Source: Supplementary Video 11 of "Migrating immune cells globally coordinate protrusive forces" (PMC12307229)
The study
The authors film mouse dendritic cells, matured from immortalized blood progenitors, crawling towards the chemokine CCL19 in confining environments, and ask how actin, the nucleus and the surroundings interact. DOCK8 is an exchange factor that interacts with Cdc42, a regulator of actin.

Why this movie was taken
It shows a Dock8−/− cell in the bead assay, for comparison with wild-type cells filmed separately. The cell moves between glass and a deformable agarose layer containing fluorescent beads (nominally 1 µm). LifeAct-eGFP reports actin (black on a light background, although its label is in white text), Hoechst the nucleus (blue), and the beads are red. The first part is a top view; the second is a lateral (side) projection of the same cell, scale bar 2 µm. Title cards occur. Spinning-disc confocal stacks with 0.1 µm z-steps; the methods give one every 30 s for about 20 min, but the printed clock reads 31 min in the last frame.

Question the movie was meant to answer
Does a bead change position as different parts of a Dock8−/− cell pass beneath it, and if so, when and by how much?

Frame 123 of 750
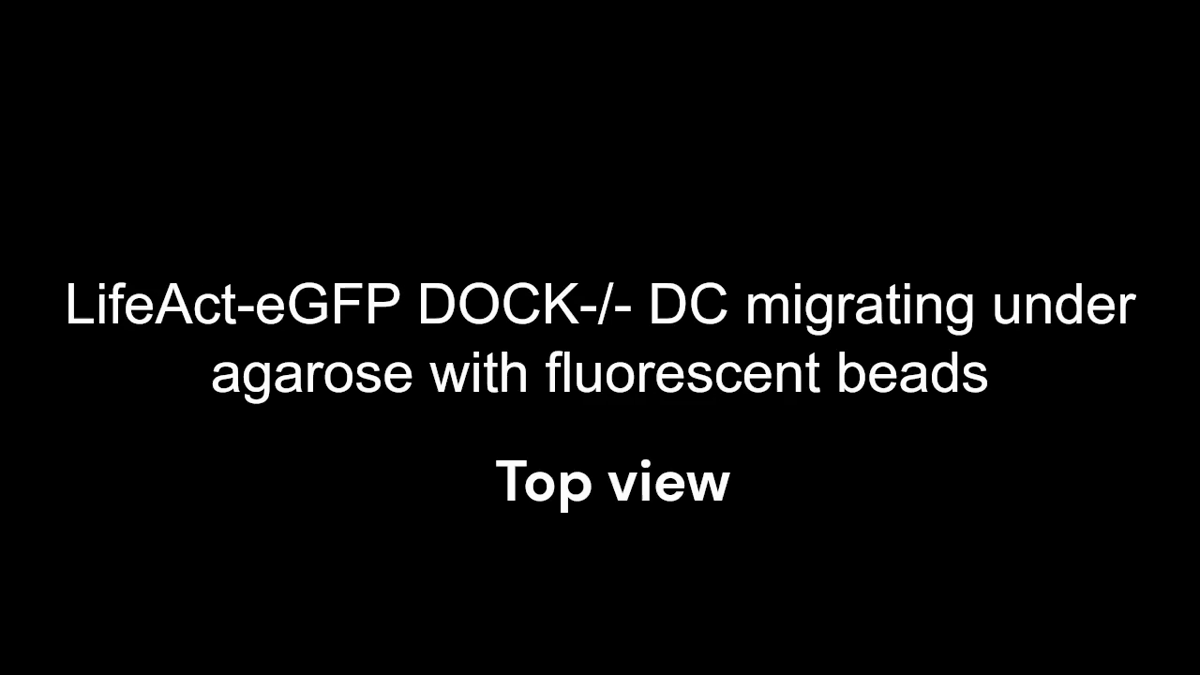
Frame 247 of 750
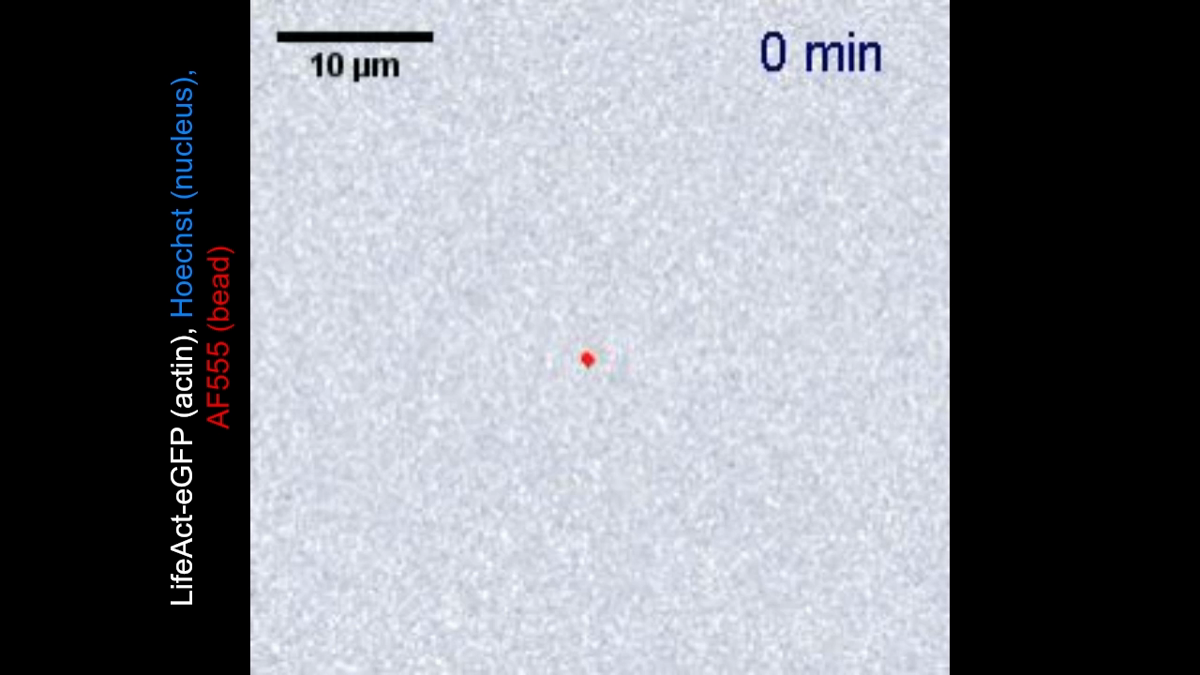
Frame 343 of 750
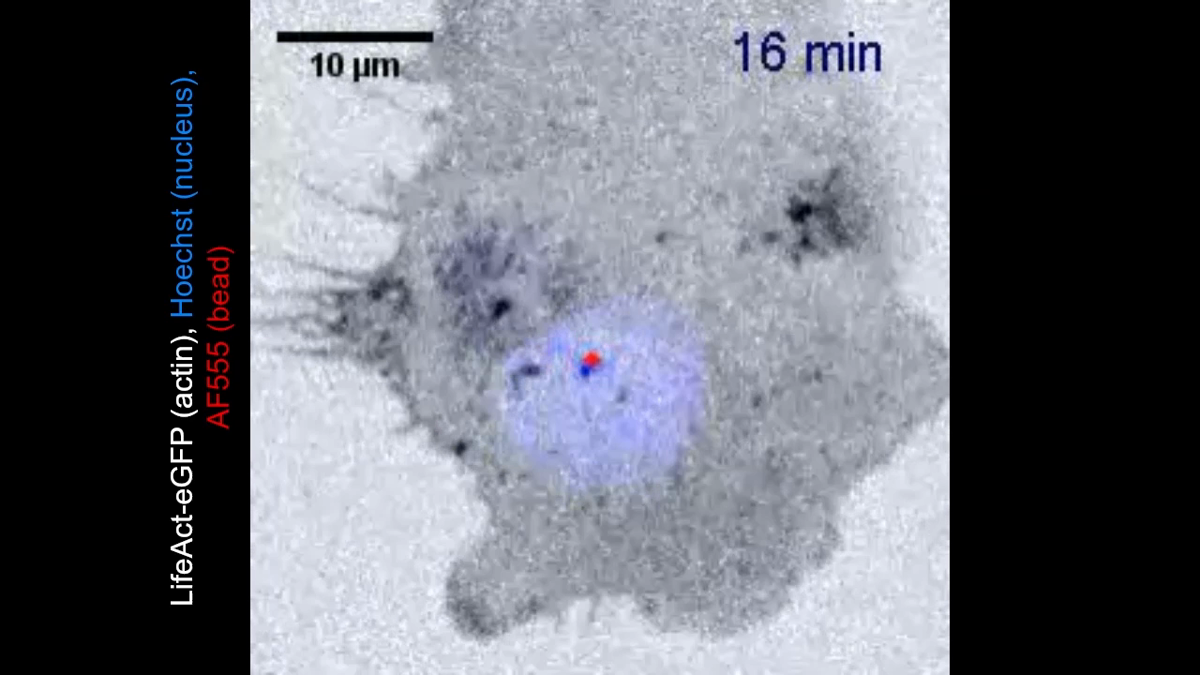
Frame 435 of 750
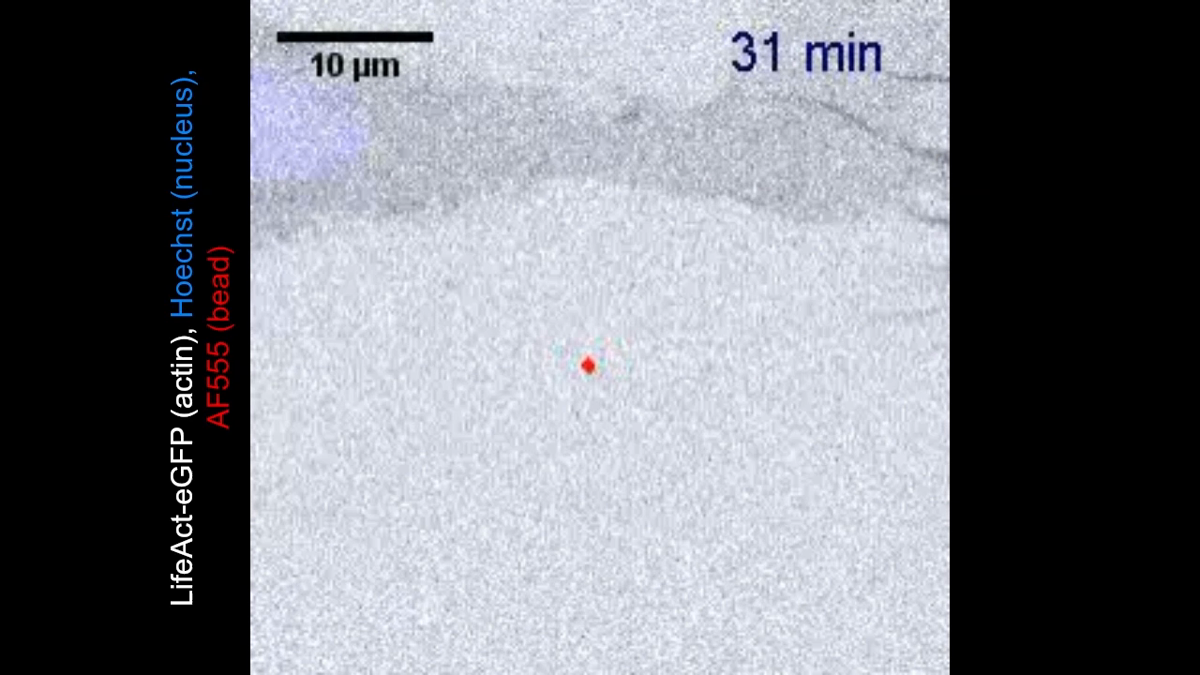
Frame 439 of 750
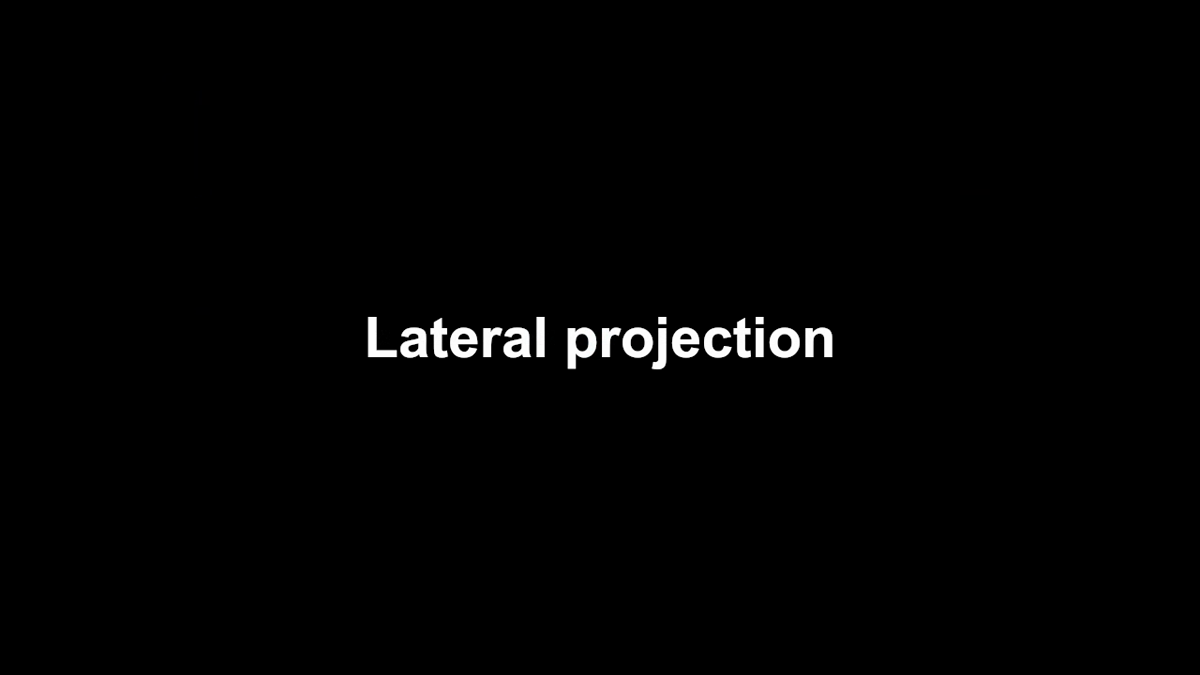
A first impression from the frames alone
Dense LifeAct patches appear where front lobes split and re-join, including a site with no visible bead. Frames: at 9 min the front is split at the bead, with LifeAct along the cleft, and by 12 min a dense patch lies just ahead of the bead. A second notch between the upper and forward lobes is open at 12 and 15 min in nearly the same place while the lobes advance. At 16 min that notch is closed and filled by a new or renewed dense patch with a diffuse halo, far from the bead. My notes tied the first patch to the bead as an obstacle; the second event suggests the trigger may be cleft closure itself (membranes meeting, folding or trapping gel), or an unlabelled obstacle holding the notch in place. Known: in other leukocytes, WASP and Arp2/3 actin gathers at inward-curved membrane. Inference: Dock8−/− cells may still build strong transient actin at lobe junctions through a DOCK8-independent route, so the mutant would lack the position or persistence of an actin pool rather than the ability to make one. A single patch carried forward is a weaker alternative, because the 15 min frame shows only modest LifeAct at the notch.

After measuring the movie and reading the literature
Transient actin patch where cell-front lobes meet
In one dendritic cell lacking DOCK8, a dense actin patch grew in a cleft just beyond a bead, moved forward with the junction between two front lobes, faded and flared once more; what triggers it is untested.

First, what is missing. No test here separates new actin from folded membrane, or closure from lobe retraction. The random-position null and the wild-type measurement failed. Everything positive rests on one patch, with two rises, in one cell.

A Dock8-/- dendritic cell should lack the central actin pool that pushes the gel away. The first reader saw dense LifeAct beside the bead and later at a second notch, and proposed that cleft closure calls up actin.

The patch is real. The front splits at the bead at about 8-9 min and a dark seam forms just beyond it. The dense area jumps from 7 to 24 um2 in one step and reaches 47 um2 by 14 min. A small LifeAct-free pocket beside the bead appears after the seam has formed and is gone by 315, so it was not simply caught at closure.

The two-site account needs correcting. Frames the first reader did not have show one patch moving with the junction. It nearly vanishes at 337-339 (5 and 3 um2), returns at 343 (23 um2) as the upper notch fills, and is gone by the next image.

Is closure the trigger? Untested. Both rises lie on a seam or filling notch. Against it, the lower-right notch levels out without a rise at that moment (1.33, 1.28, 1.27), though contact was not shown and the same series reads 1.80 and 1.77 at other times. Open inward-curved edge is not enriched (0.95 against 0.96, 35 acquisitions). A dense patch at 297 lies about 6 um from listed notches. In Video 3, lobes meet round a hole without a dense patch, by eye. In Video 9, WASp does not gather where lobes abut.

Nor is it clearly a mutant trait: dense LifeAct at lobe bases or necks appears by eye in one other Dock8-/- cell and in one cell with a central pool.

The best reading, at about 45%, is a local actin burst at the base of competing lobes. Overlap remains a strong rival, because the patch averages only about twice the cell median. This fits the paper's branched front and stronger leading-edge actin. Fig. 4 and Extended Data Fig. 4, the figures of this experiment, do not report it; the other figures and the full Methods were not opened. The nearest paper opened links bead-induced inward membrane to WASP in neutrophils; Snx33 work points the other way. New here is only the single moving, re-flaring patch.

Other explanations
1. Overlapping or folded membrane, or thicker cell, with little actin rise. For: mean 1.6-2.2x is what two layers would give; no membrane marker. Against: local peaks 3-4x; no clear extra height in the side projection (half-height 1.23 um at 637-639, 0.98-1.19 um in the other frames), but that view mixes the whole width. About 20%.

2. Closure itself (membranes meeting) triggers actin. For: both rises sit on a seam or filling notch (2 of 2 in this cell). Against: lobes meeting round a hole in Video 3 without a dense patch, by eye; the lower-right notch levels with no rise, though this may not be a closure; a dense patch at 297 away from listed notches; the first patch lasts about 4 min. About 17%.

3. One patch carried forward, nothing more. For: continuous track 309-333. Against: near loss at 337-339 and return at 343. About 8% as the whole account.

4. Macropinosome-like or ruffle closure. For: ring-like texture at 297 and 325. Against: no tracer, no vesicle followed. About 7%.

5. Hidden obstacle at the second notch, or display artefact. Against: the notch moves, from (725,229) at 321 to (809,250) at 339; the patch spans many acquisitions and is dark in the side view too. About 3%.

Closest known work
Nearest opened: PMC8719638 (passages). Neutrophil WASP enriches at bead-induced inward or saddle-shaped membrane and supports Arp2/3 actin. Same: actin at a bead-linked indentation. Differs: sub-micron ventral invaginations, no DOCK8 mutant. Left as new: only a cell-scale, moving and re-flaring LifeAct patch at a lobe junction in 1 Dock8-/- cell.

PMC12307229 (source, passages): same movie; branching and stronger leading-edge actin, no junction patches in what I read.

PMC10499897 (passages): Snx33 limits leading-edge actin at inward curvature. Goes against inward curvature as a simple cause; in line with a check. Different cells, cell-cell contacts.

PMC12889812 (passages): neutrophils in epithelium show a Cdc42/WASP central network and separate front foci at E-cadherin contacts. Front actin separable from the central pool, but not at lobe junctions.

Not read: Gaertner et al. 2022 (Dev Cell), on WASp actin patches, cited in the review file; searches did not return it. It may be closer than all of these.

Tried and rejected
Two independent patches: rejected, one continuous patch until 333. General enrichment at open inward-curved edge: not found (0.95 against 0.96); insensitive to patches deeper inside. Gel trapped at first closure: weakened, since no pocket is measured at 297 or 301. Lower-right notch as a clean closure without actin: withdrawn, it levels out and contact was not shown. Peaks of 3-4x as proof against overlap: withdrawn, the mean is about twofold. Patch as a dorsal, load-bearing pool: not shown; it peaks 0-0.4 um above the lower image edge. Bead rise (0.99 um at 613, 1.25 at 619, 1.63 at 631, 2.28 at 637) overlaps patch growth, but the nucleus arrives in the same interval. Random-position null and Video 3 patch ratio: failed, no result.

